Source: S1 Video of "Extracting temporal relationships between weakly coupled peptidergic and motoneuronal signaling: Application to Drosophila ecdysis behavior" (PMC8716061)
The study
The authors compare calcium activity of CCAP peptide neurons and motoneurons in isolated Drosophila nervous systems with the movements of whole pupae during ecdysis, the behaviour used to shed the old cuticle.

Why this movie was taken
It is an example of the image analysis of behaviour. One Drosophila melanogaster pupa (genotype not stated) was removed from its puparium at the very start of the behaviour, covered with halocarbon oil and filmed under a microscope (20X); no hormone was added. Left: raw colour video with a printed clock (20:46:26 to 21:41:42, about 55 min). Right: the processed black-and-white silhouette. Bottom: a time-space diagram, empty at first, with time running left to right and the anteroposterior axis vertical (anterior at top). Colour gives the midline's lateral position: darker is nearer the left side, lighter nearer the right. No fluorescent marker; no scale bar. Which end of the pupa in the image is anterior is not stated.

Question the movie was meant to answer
What body movements does the pupa make during ecdysis, when and how regularly, and can silhouette and midline tracking capture them?

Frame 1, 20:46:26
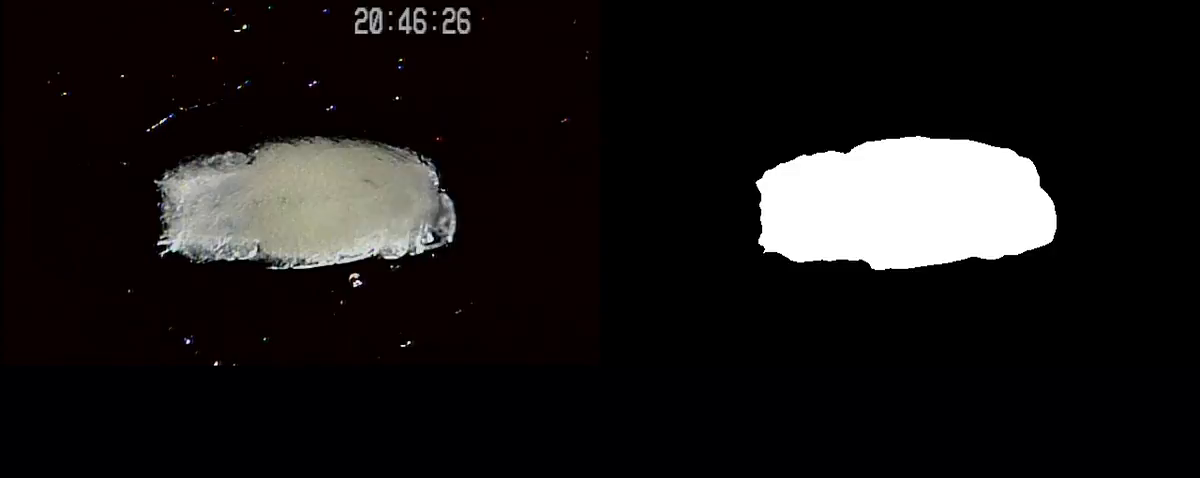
This Drosophila pupa is about to shed its old cuticle, a task that turns a hormone signal into a timed sequence of movements. From other work, Inka cells on the tracheae release ecdysis-triggering hormone, which acts on central peptidergic neurons, including those making CCAP. Their peptides then modulate the circuits driving motoneurons, and body-wall muscles squeeze the hemolymph-filled body against its cuticle. Pupal ecdysis normally passes through pre-ecdysis contractions, side-to-side abdominal swinging with head eversion, and post-ecdysis movements. No hormone was added, so the animal's own signals should set the timing here. Neurons and muscles are not visible; the midline will serve as a readout of motor output, with lateral bends showing left-right imbalance in muscle contraction.

At 20:46:26 the pupa lies nearly straight, with no strong bend to either side. Its opaque, cream tissue, probably largely fat body, fills most of the length, while one end is paler and more translucent, perhaps loosened cuticle with little tissue behind it. No everted head or extended appendages can be made out, consistent with the start of the behaviour. One frame cannot show whether contractions have begun, and I cannot yet say which end is anterior.

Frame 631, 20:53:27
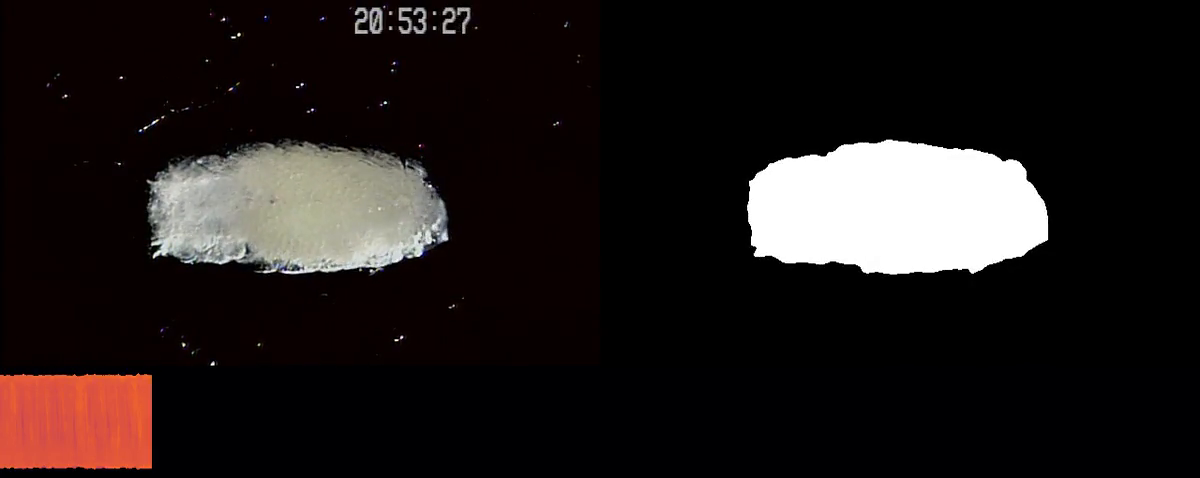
The pupa is already contracting, in a mild, repeated pattern that fits pre-ecdysis. Body-wall muscles pull in one short stretch of flank at a time, now on one side and now on the other, with a dent on either side roughly every 30 s. The dents travel: from 20:52:32 to 20:52:50 one moves along a single flank from near the non-pale end, past mid-body, to where cream tissue meets the pale end. Others take the same path within about 6-18 s. The muscles thus probably contract and relax in sequence, pushing hemolymph into neighbouring segments ahead of the wave.

The midline map carries many faint, closely spaced bands with little contrast, so left-right imbalance recurs but bends stay small. In other work, pre-ecdysis consists of alternating rolling contractions that travel toward the head along the abdomen's sides (PMC4581697). If these are the same movements, the pale end is anterior.

Body length hardly changes and no everted head is visible. The motor circuits are probably active but not yet in the swinging programme.

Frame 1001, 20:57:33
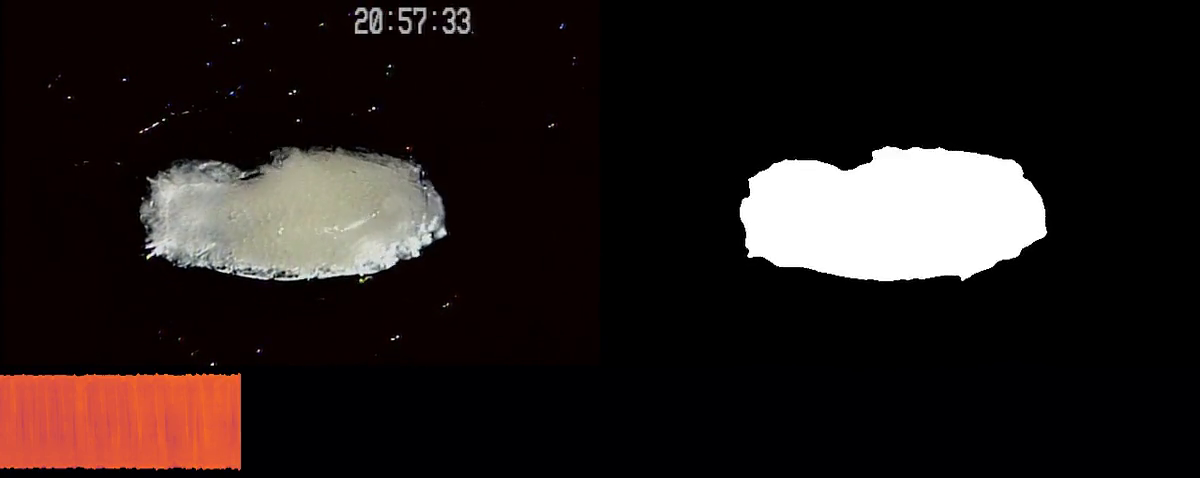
The pupa is still in a pre-ecdysis pattern, and its one-sided contractions keep alternating between the flanks. At 20:54:09 one flank is drawn in near mid-body while the opposite flank bows outward. From 20:55:38 to 20:55:56 a dent again runs along one flank, from near the non-pale end to the border of the pale end. At 20:57:33 a deep notch sits at that border, which is where such waves finish, while the opposite flank is smoothly rounded. Body-wall muscles on one side probably shorten in sequence while the other side yields to displaced hemolymph. At 20:56:09 both flanks are nearly even, so the bends relax between contractions. At 20:56:51 both flanks are dented, so the sides can overlap.

Each side's motoneurons are therefore probably recruited separately and in turn, from the non-pale end toward the pale end. The midline map adds more closely spaced, low-contrast bands with no clear change in rhythm. Body length stays almost constant and no everted head is visible, so the swinging phase has apparently not begun.

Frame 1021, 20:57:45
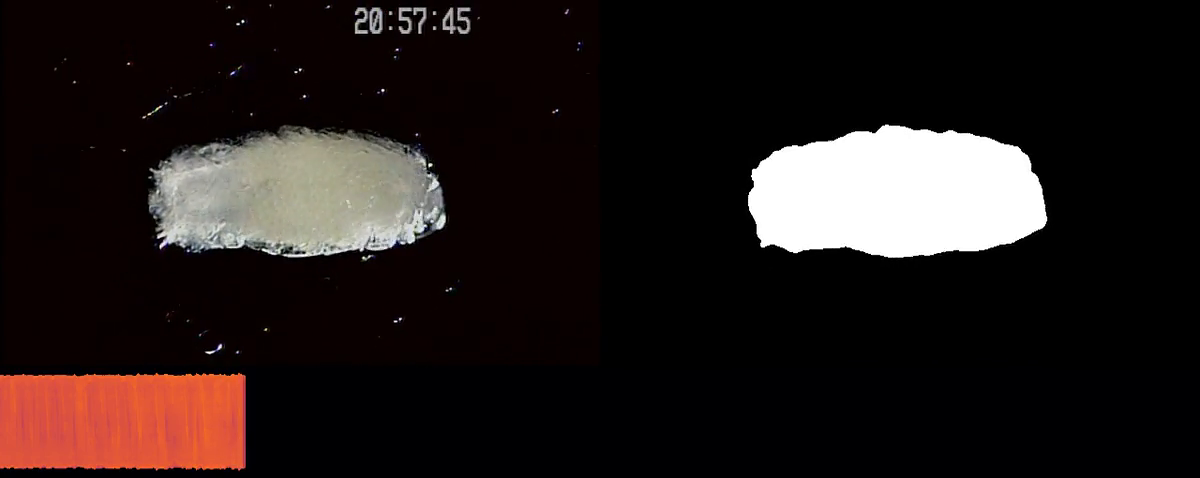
The pupa relaxes its one-sided contraction within seconds. The deep notch where cream tissue meets the pale end at 20:57:33 has almost gone by 20:57:39, leaving only a shallow step, and by 20:57:45 that flank bows outward. Body-wall muscles there have probably relaxed, with pressurised hemolymph pushing the soft flank back out. So a contraction can fade in under about 6 s once its wave has reached the pale end.

By 20:57:45 the opposite flank has a shallow dent at about the same level along the body. This is probably the next contraction on the other side, continuing the left-right alternation, although it is still small.

Body length barely changes and no everted head is visible. The midline map steps abruptly here because the whole field moves, particles in the oil included, so the step is not a bend. The pupa still appears to be in the pre-ecdysis phase.

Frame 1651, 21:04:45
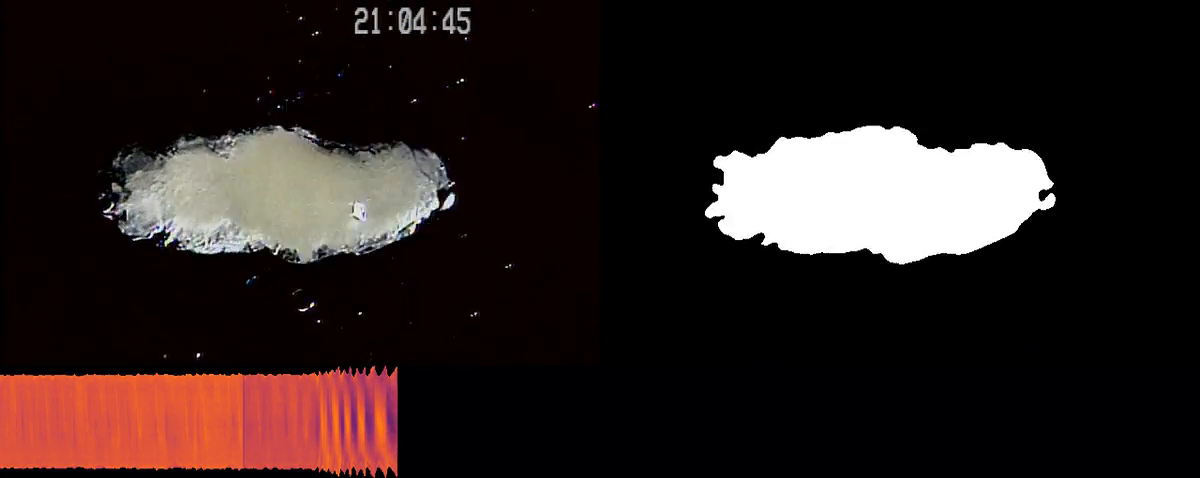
The pupa switches from pre-ecdysis contractions to the large side-to-side swings of ecdysis, about 14 minutes into the recording. It is nearly straight until 21:00:38, bends clearly to one side by 21:01:03 and to the other by 21:01:15. The swings deepen over the next minute. Left and right body-wall muscles now take turns strongly, with a cycle of about 30 s at first that lengthens to about 60 s by 21:04:26.

Within the first minute, over about four swings, the nearly straight body becomes about 15-17% longer. It extends at the pale end, and cream tissue fills much of that end. Hemolymph and tissue are thus probably driven into it, as expected of head eversion; in other work it follows the onset of swinging by 1-2 minutes (PMC4581697). The pale end is therefore probably anterior, although no head outline can be made out. Bends begin at the non-pale end and reach the pale half several seconds later; the oppositely indented flanks at 21:04:45 fit such a wave.

In other work, CCAP neurons are needed for this switch (PMC4581697). A thin flap projecting beyond the non-pale tip from about 21:01 is probably old cuticle slipping back.

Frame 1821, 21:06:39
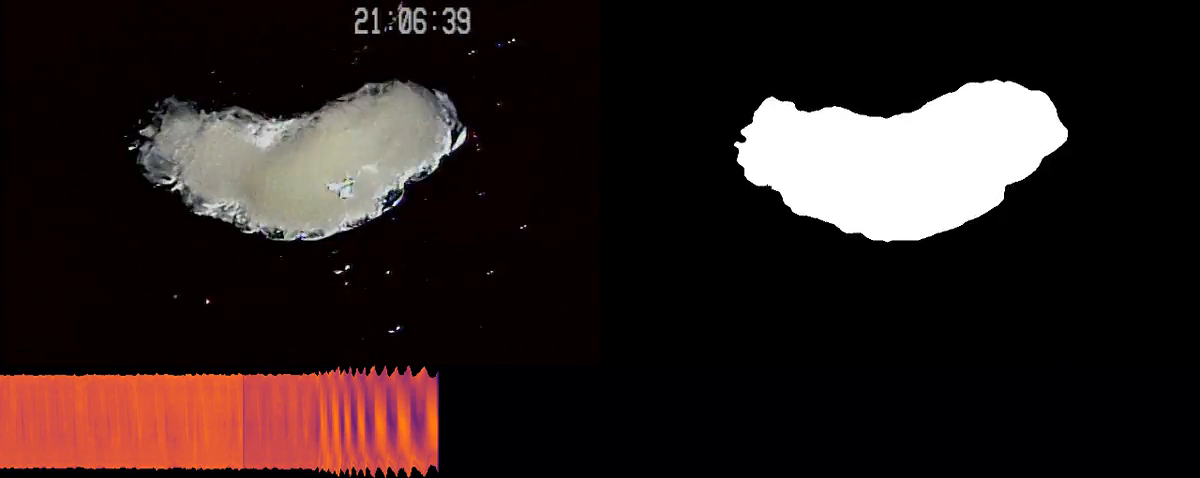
The pupa's swing motor pattern is strong and orderly and keeps slowing. The body goes from nearly straight (21:04:45) to a deep bend (21:05:03), to the opposite arch (21:05:27 to 21:05:45), then through straight (21:06:03) back to the first bend (21:06:21). Successive bends to the same side are now about 65-90 s apart and each is held for about 20-30 s, against roughly 30 s and 10 s when swinging began. In other work, swings are rapid at first and slow after head eversion (PMC8331185), which fits this order. Changing peptide modulation or load from the loosened cuticle could contribute.

Before one side has fully relaxed, the opposite flank is already indenting near the non-pale end, at 21:05:45 and again at 21:06:39. Each bend reaches the pale half roughly 6-18 s after that end, so left and right motoneurons are probably recruited in overlapping, travelling turns. In other work, swings travel from tail to head (PMC8331185). If the pale end is anterior, these would push hemolymph headward.

End-to-end length varies with each swing, but each time the body passes through straight it is still clearly longer than before swinging, so the gain in length lasts.

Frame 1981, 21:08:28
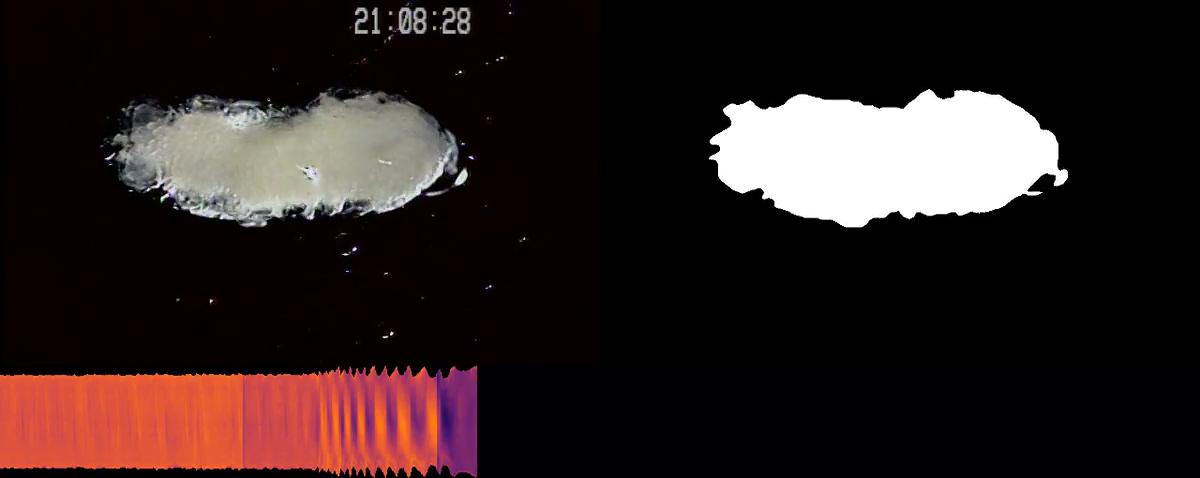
The pupa makes one last deep swing in this interval, and then its swings shrink sharply. It arches hard at 21:06:57; by 21:07:15 the non-pale end has uncurled while the bend nearer the pale end persists, supporting travel toward that end. The opposite arch then comes only as a shallow dent near the non-pale end, at about 21:07:39, and further weak bends follow at 21:08:09 and 21:08:28. The circuits may still alternate sides, then, without recruiting enough muscle to bend the body. The midline map shows no bold alternation; its abrupt shift near 21:06:36 is a movement of the whole field, particles in the oil included, not a lasting bend.

Between 21:07:27 and 21:07:33 both flanks narrow near the non-pale end, so left and right muscles there probably contract together. The body is shortest while straight from about 21:07:39 to 21:07:57 and is about 9% longer by 21:08:21. In other work, post-ecdysis includes stretch-compression movements (PMC8331185), so that phase may be starting. A pause in swinging is equally possible.

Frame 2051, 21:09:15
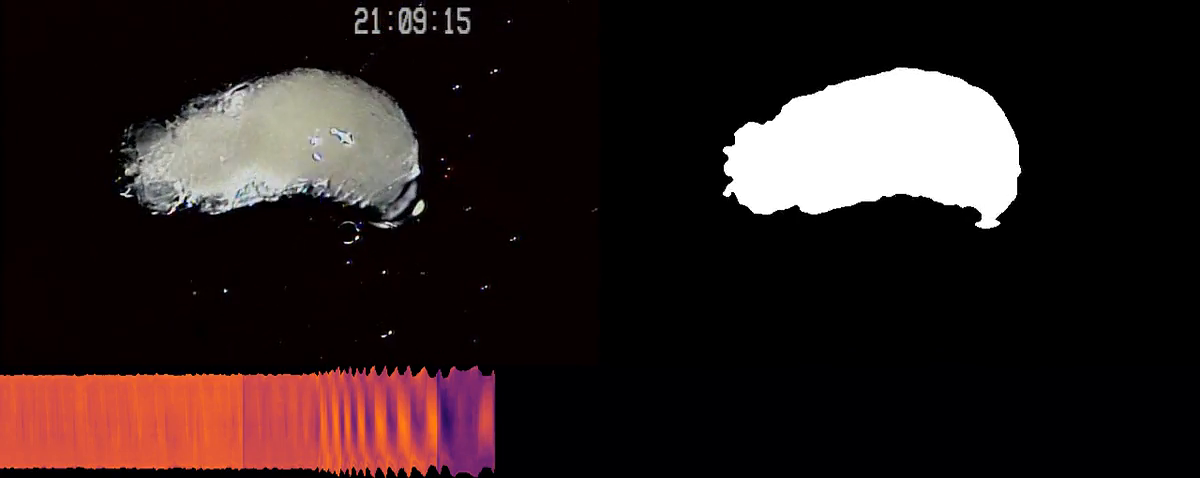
The pupa resumes strong swinging, so my earlier thought that post-ecdysis might be replacing the swings now looks less likely; the quiet spell was at least partly a pause. One flank goes from a shallow dent at 21:08:28 to a deep bend by about 21:08:33-21:08:39. The pupa then holds that posture for about 30 s, until 21:09:03, and by 21:09:15 it has arched the opposite way. The midline map agrees, with a new light band cutting into its dark stretch.

The long hold suggests that motoneurons on one side kept their muscles contracted, followed by a handover to the other side within about 12 s. Loosened cuticle resisting the body could also prolong the posture.

At 21:09:15 the non-pale end curls most while the pale end stays straighter, fitting a start at the non-pale end. The preceding bend, though, first showed near mid-body, so that origin may vary. A post-ecdysis pattern that includes swings remains possible.

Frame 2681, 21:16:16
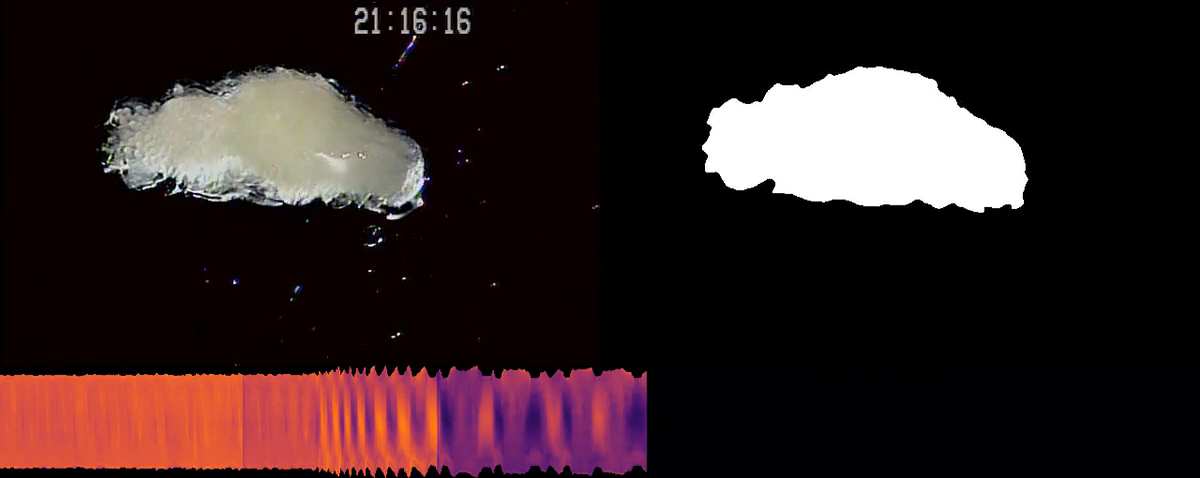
The pupa's swing programme continues but runs slower and less regularly. After the arch at 21:09:15 it straightens by about 21:10:00, then bends to the same side again at 21:10:51 without an opposite bend between, so strict left-right alternation has already failed once. Alternation then returns, with deep bends at about 21:11:51, 21:12:39, 21:13:57 and 21:15:33, the last held for nearly a minute. Bends to the same side are now about 1.3 to 3.2 minutes apart, against 65-90 s earlier. The muscles can still bend the body deeply, so the change lies mainly in how often the motor circuits start a bend and how long they hold it.

At 21:11:34 one flank is drawn in near the non-pale end, shortly before the body bends to that side. At 21:16:16 that flank flattens there again while mid-body still arches, fitting contraction that starts at this end.

In other work, swinging lasts about 10 minutes after head eversion (PMC4581697) before post-ecdysis movements. A shift in CCAP-neuron peptides may drive the slowing here; fatigue is an alternative.

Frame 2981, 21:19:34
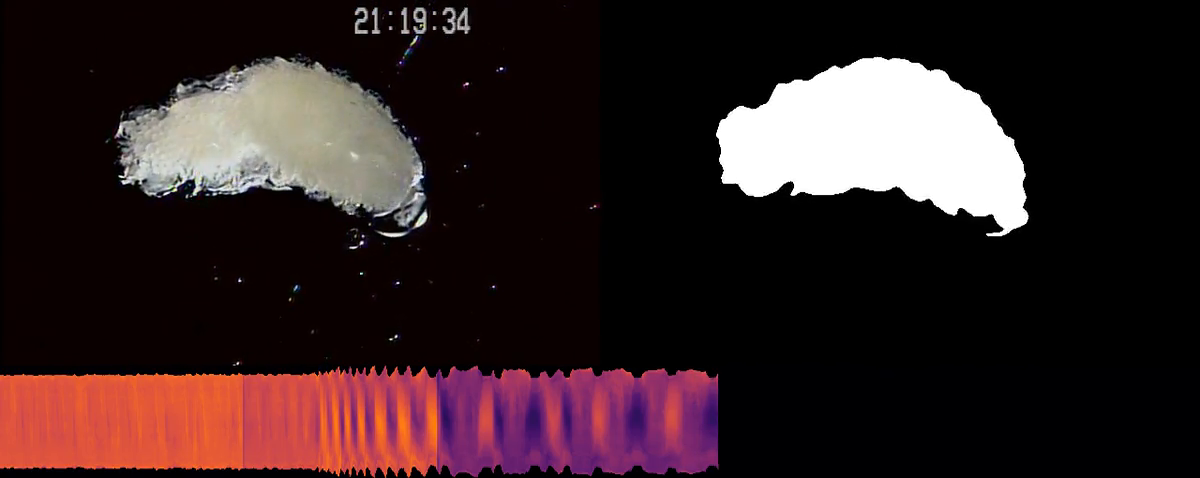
The pupa completes about one slow swing cycle, so its motor circuits still alternate sides but start each bend at long intervals. It relaxes to nearly straight by 21:16:46, bends deeply by 21:17:15, straightens again by 21:17:52 and arches the other way by 21:19:04. Bends to the same side are about 3.3-3.5 minutes apart here, slightly longer than in the preceding minutes. The muscles still bend the body deeply, which argues against simple fatigue and fits less frequent central drive, perhaps through changing peptide modulation.

The second bend builds in two steps. At 21:17:52 one flank already tapers near the non-pale end while mid-body on that side still bulges. That end then turns by 21:18:28 and stays part-bent for about 40 s before the whole body arches, supporting contraction that starts there and spreads toward the pale end. The arch is still deep at 21:19:34, although the body has begun to lengthen again, so release may be starting.

The thin translucent flap present beyond the non-pale tip since swinging began is still there. It is probably old cuticle gathering at that end, as expected if the end is posterior.

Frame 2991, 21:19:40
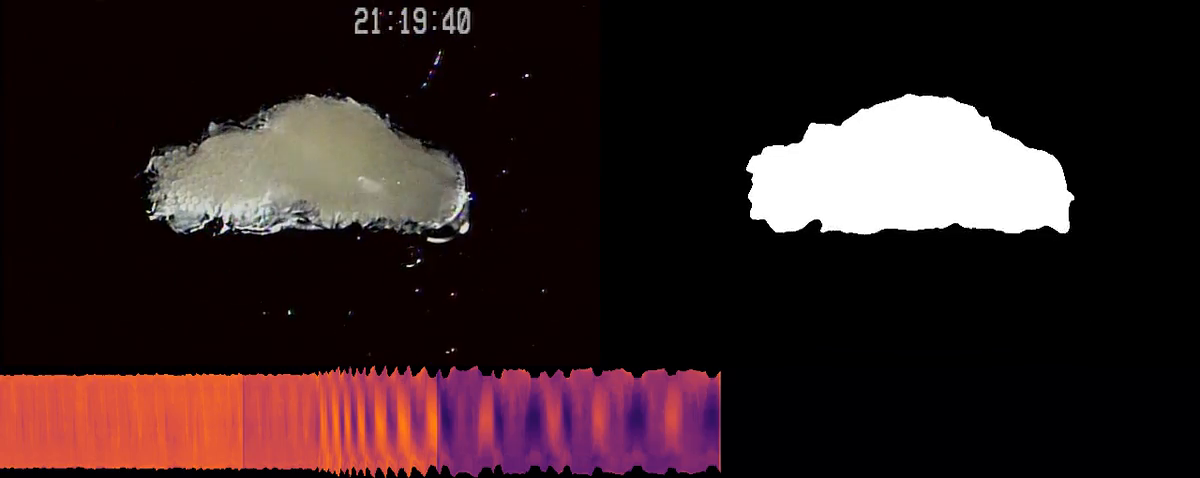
The pupa is letting go of its held bend, most clearly at the non-pale end. Between 21:19:34 and 21:19:40 that end swings out of its curl, the inner flank goes from concave to nearly flat, and the body spans slightly more end to end. The bend as a whole loses about a third of its depth, since the pale half and the mid-body bulge keep almost the same shape. The arch was held deep for about half a minute, and release is a matter of seconds rather than minutes. The start of the bend took far longer than this.

The outer flank also flattens and dips slightly between mid-body and the non-pale end. Body-wall muscles there may have started contracting as the opposite side relaxes, but passive recoil of the pressurised body explains the shape as well. The slowing of the swings thus probably lies in the waiting and holding periods rather than in relaxation.

The whole field moves in this interval, particles in the oil included, so the step in the midline map is not a bend.

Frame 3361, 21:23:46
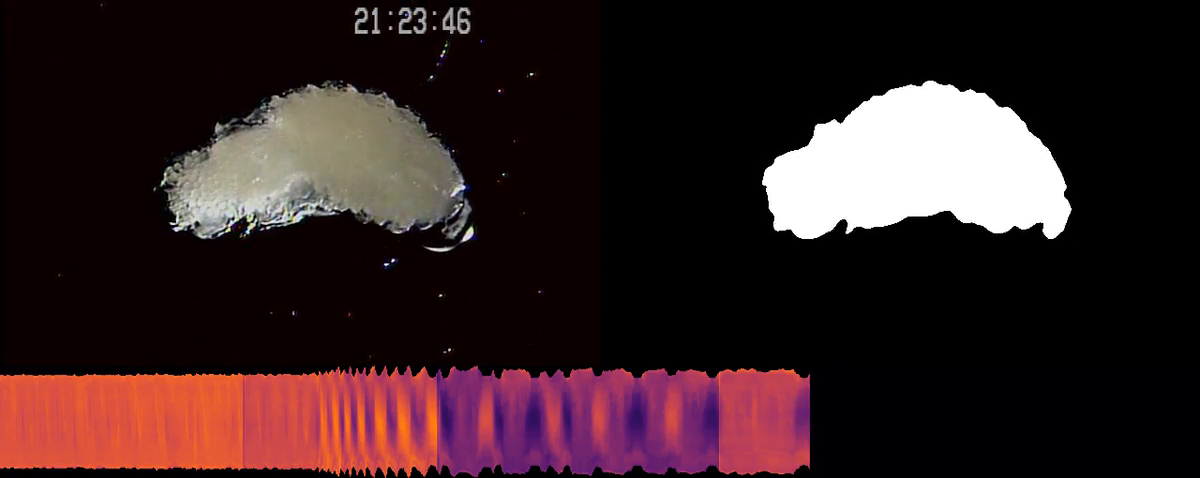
The pupa breaks its left-right alternation: after releasing the bend at 21:19:40 it makes no deep bend for over 3 minutes, then bends again to the same side, clearly by 21:23:04 and deeply by about 21:23:15. The only movement to the other side is a brief, shallow turn at about 21:21:10. The midline map is correspondingly almost flat until its last few seconds.

The muscles are not silent in between. Both flanks narrow near the non-pale end at 21:20:22, so left and right muscles there probably contract together, pushing hemolymph toward mid-body. A two-sided taper returns from 21:21:22 to 21:21:46. Each time the body shortens by about 5-6% and then lengthens again, about 80 s apart, so compression and stretch do recur.

In other work, post-ecdysis combines such stretch-compressions with swings of the posterior abdomen (PMC8331185). The motor circuits may therefore be entering that phase, with bilateral squeezes between slow bends, as peptide modulation changes.

